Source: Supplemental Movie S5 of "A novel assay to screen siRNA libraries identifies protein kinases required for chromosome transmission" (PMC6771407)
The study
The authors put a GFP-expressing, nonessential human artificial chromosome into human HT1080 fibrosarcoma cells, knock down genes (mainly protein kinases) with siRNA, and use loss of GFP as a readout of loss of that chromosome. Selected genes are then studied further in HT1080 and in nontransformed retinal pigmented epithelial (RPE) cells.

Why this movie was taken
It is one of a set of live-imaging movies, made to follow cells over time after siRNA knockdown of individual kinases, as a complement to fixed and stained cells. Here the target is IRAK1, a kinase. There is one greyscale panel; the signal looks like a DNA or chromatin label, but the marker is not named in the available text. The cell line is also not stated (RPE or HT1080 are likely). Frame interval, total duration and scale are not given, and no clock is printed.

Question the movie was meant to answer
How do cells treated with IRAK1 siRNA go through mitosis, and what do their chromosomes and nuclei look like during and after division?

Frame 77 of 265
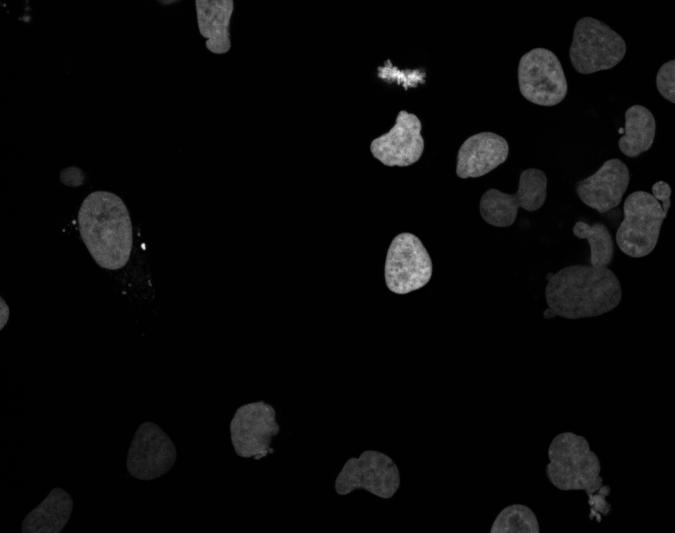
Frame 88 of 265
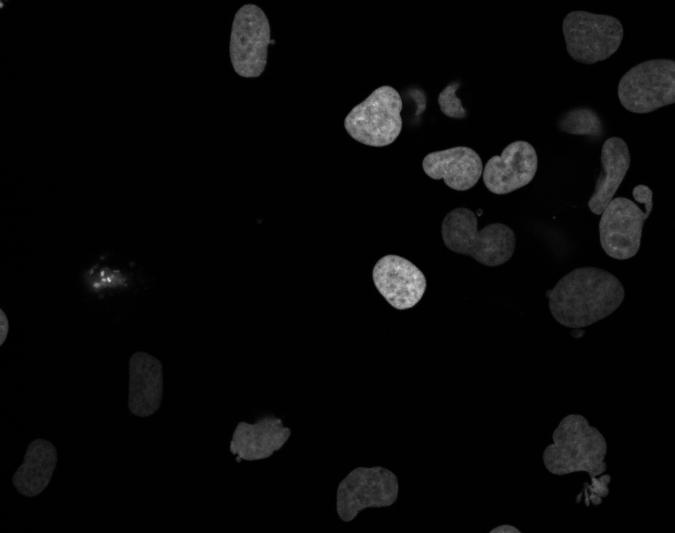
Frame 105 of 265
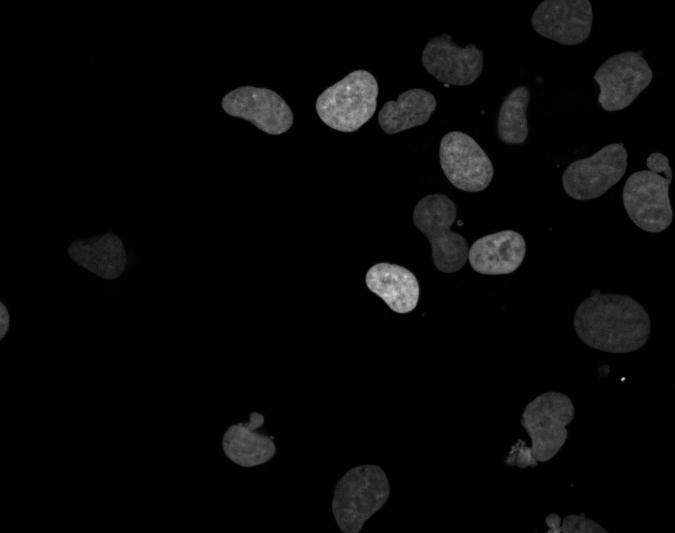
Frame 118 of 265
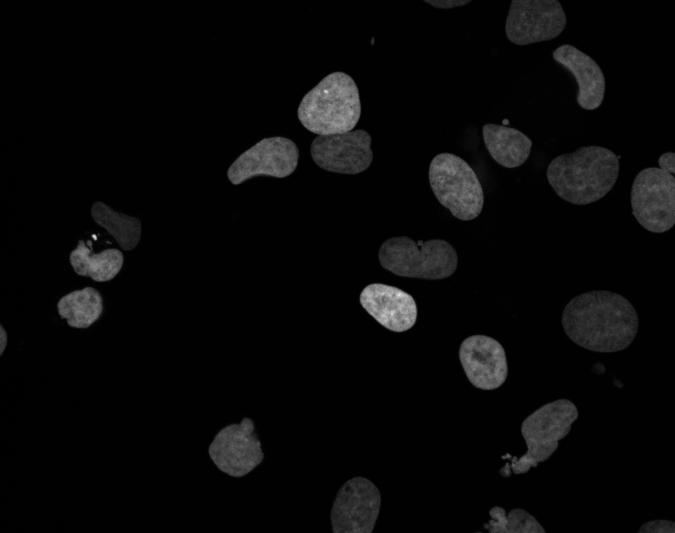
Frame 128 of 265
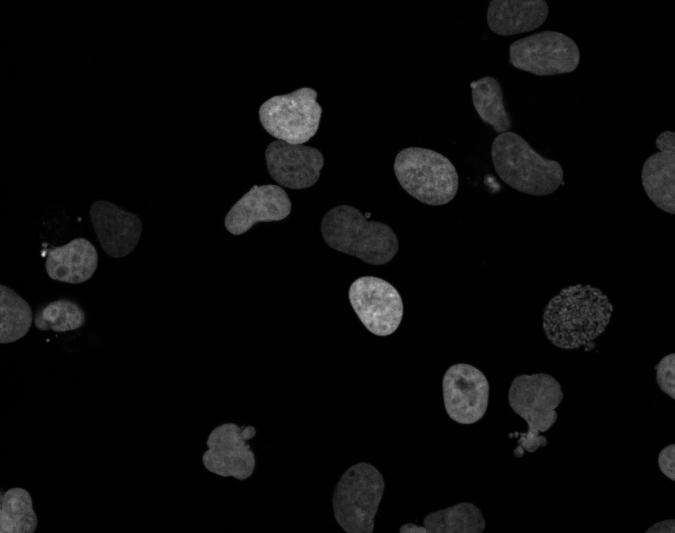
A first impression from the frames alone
The sixth cell's daughters stay pressed together and come to resemble their two-lobed mother. The frames show a dim mother nucleus made of two round lobes on a thin neck (77-109). At about 128-131 a curved line crosses the junction, as if the lobes overlap. It condenses as one, divides near 193, and its two daughters are still touching in the sampled frames from 205 to 265. At 220 they look like one bilobed nucleus. The first sister pair and the third-cell sisters moved apart. My inference is that cytokinesis or final nuclear separation may have failed, leaving one binucleate or bilobed cell. The mother could have arisen the same way, which would make her lobes two nuclei and not one, contrary to my notes. The small size of the daughters argues against doubled DNA content. Only chromatin is visible, so slow-moving, fully separated sisters are a real alternative.

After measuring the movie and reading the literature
Two-lobed nucleus divides; daughters stay close but separate
In one IRAK1-siRNA movie a single two-lobed nucleus divides into two small nuclei that stay side by side to the end, mostly in contact but briefly parting, so they did not fuse, and whether the cell itself failed to split cannot be seen.

The decisive tests, a membrane or midbody label and true DNA content, cannot be run on this chromatin-only, single-section movie. What follows concerns one lineage.

The mother is real. She drops into the focal plane at frames 62-74, first as a teardrop, then as a dumbbell. Her neck broadens over the next hundred frames, and a curved line crosses it at about 126-136, a fold or an overlap. Both lobes condense together, merge into one chromosome mass, and divide in two at about 192-196. Her area before mitosis, about 3300 px, is no larger than the one ordinary mother measured. That favours one genome complement only weakly: it also equals the sum of her two daughter nuclei, and area tracked genome content poorly in the third cell. What made the lobes is not seen.

The daughters stay close. Centres are 31-47 px apart in 65 of 65 measured frames, during shared travel. They segment as one object in 53 of 58 frames from 205 onward. Yet they are two objects in 5 of 58 (232-235, 255-256), and enlarged frames show borders and independent outlines. The two-lobed look at 220 is contact in projection, and nuclear fusion is excluded. Failed cytokinesis is neither shown nor excluded, because nuclei in one cell can also part.

Evidence for something unusual: the third-cell sisters in this movie separated after about 34 frames of intermittent contact, and one control pair separated within a few frames. Evidence for the ordinary: in TRIO a daughter lies against a non-sister, and with no frame interval given, delayed abscission cannot be told from normal timing.

Two-lobed nuclei were seen in 2 of 4 other movies (PNCK, TRIO) and in none of the control frames viewed. That sample is too small to link the shape to IRAK1.

The paper reports bridges after IRAK1 siRNA in a cytokinesis-block assay and lagging chromosomes in live imaging, with no significant abnormality after IRAK1 knockout. This lineage is not in the passages or figures read; supplements were unavailable. The nearest known point is that neighbouring cells are mistaken for binucleate cells when only DNA is stained.

Verdict: the description is largely right about closeness and wrong about uninterrupted contact. The inference of failed separation is undecided, with ordinary neighbouring sisters somewhat more likely.

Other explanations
1. Cytokinesis failed or regressed, giving one binucleate cell. For: close spacing in 65 of 65 frames, one object in 53 of 58, joint travel. Against: nothing direct; two nuclei in one cell can also part. About 30%.
2. Sisters held by a delayed midbody or thin chromatin bridge. For: at 193 chromatin projects from one anaphase mass toward the other, and the paper reports raised bridges after IRAK1 siRNA. Against: no chromatin thread seen at 231-235 or 255-256. About 15% as a lasting cause; overlaps with the best explanation.
3. Mother was binucleate, two overlapping or abutting nuclei. For: line at 126-136, roughly equal lobes, area equal to two daughter nuclei. Against: continuous neck at 74-105, no enlargement over the one ordinary mother. About 20%.
4. Mother's lobes arose from an incompletely separated earlier division. That division is not in the movie: untestable. About 20%; overlaps with the single-nucleus reading.
5. Mother's nucleus was squeezed in migration. She enters the plane as a teardrop, but the cause of the lobes is not seen. Untested.
6. Daughters fused into one lobed nucleus. Rejected by the 5 frames as two objects and visible borders. Under 3%.

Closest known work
Nearest opened: PMC11755469 (opened in part): with DNA stain only, adjacent mononucleate cells can be mistaken for a binucleate cell, especially in adherent cells. Same ambiguity; differs in being fixed lens epithelial cells. What is left as new here is only one live example of a two-lobed mother and her closely paired daughters.
PMC6771407 (opened in part): same experiment; bridges and micronuclei after IRAK1 siRNA, not this lineage.
PMC6627020 (opened in part): HT1080 nuclei deform in narrow pores and recoil by rounding; here no constriction is visible and the lobes last about 100 frames.
PMC5192180 (abstract only): abscission-checkpoint failure gives binucleate cells after PKC-epsilon loss; different kinase, not demonstrated here.
PMC13761373 (abstract only): long-lived nuclear blebs; local herniations, not two equal lobes.

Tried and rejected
Automated seed tracking of the daughters jumped to a bright neighbour after about 201-204 (later sixth-cell rows discarded), and the first mother track jumped forward at about 104 and backward at about 97 and below 76. Both were repeated with intensity and displacement limits and two-cluster splitting. Clustering makes areas of merged daughters approximate; frames 213, 247, 249 were lost. My earlier wording 'repeatedly part' was too strong: only 5 of 58 frames segment as two objects. Integrated intensity as ploidy was rejected: single section, cell-to-cell brightness differences, and the third-cell daughters' sum exceeds their mother's. The size argument is also weak for the reason in best_explanation. The TRIO touching pair at 235-245 proved non-sisters. Searches for IRAK1 with cytokinesis or nuclear lobing returned no matching report.

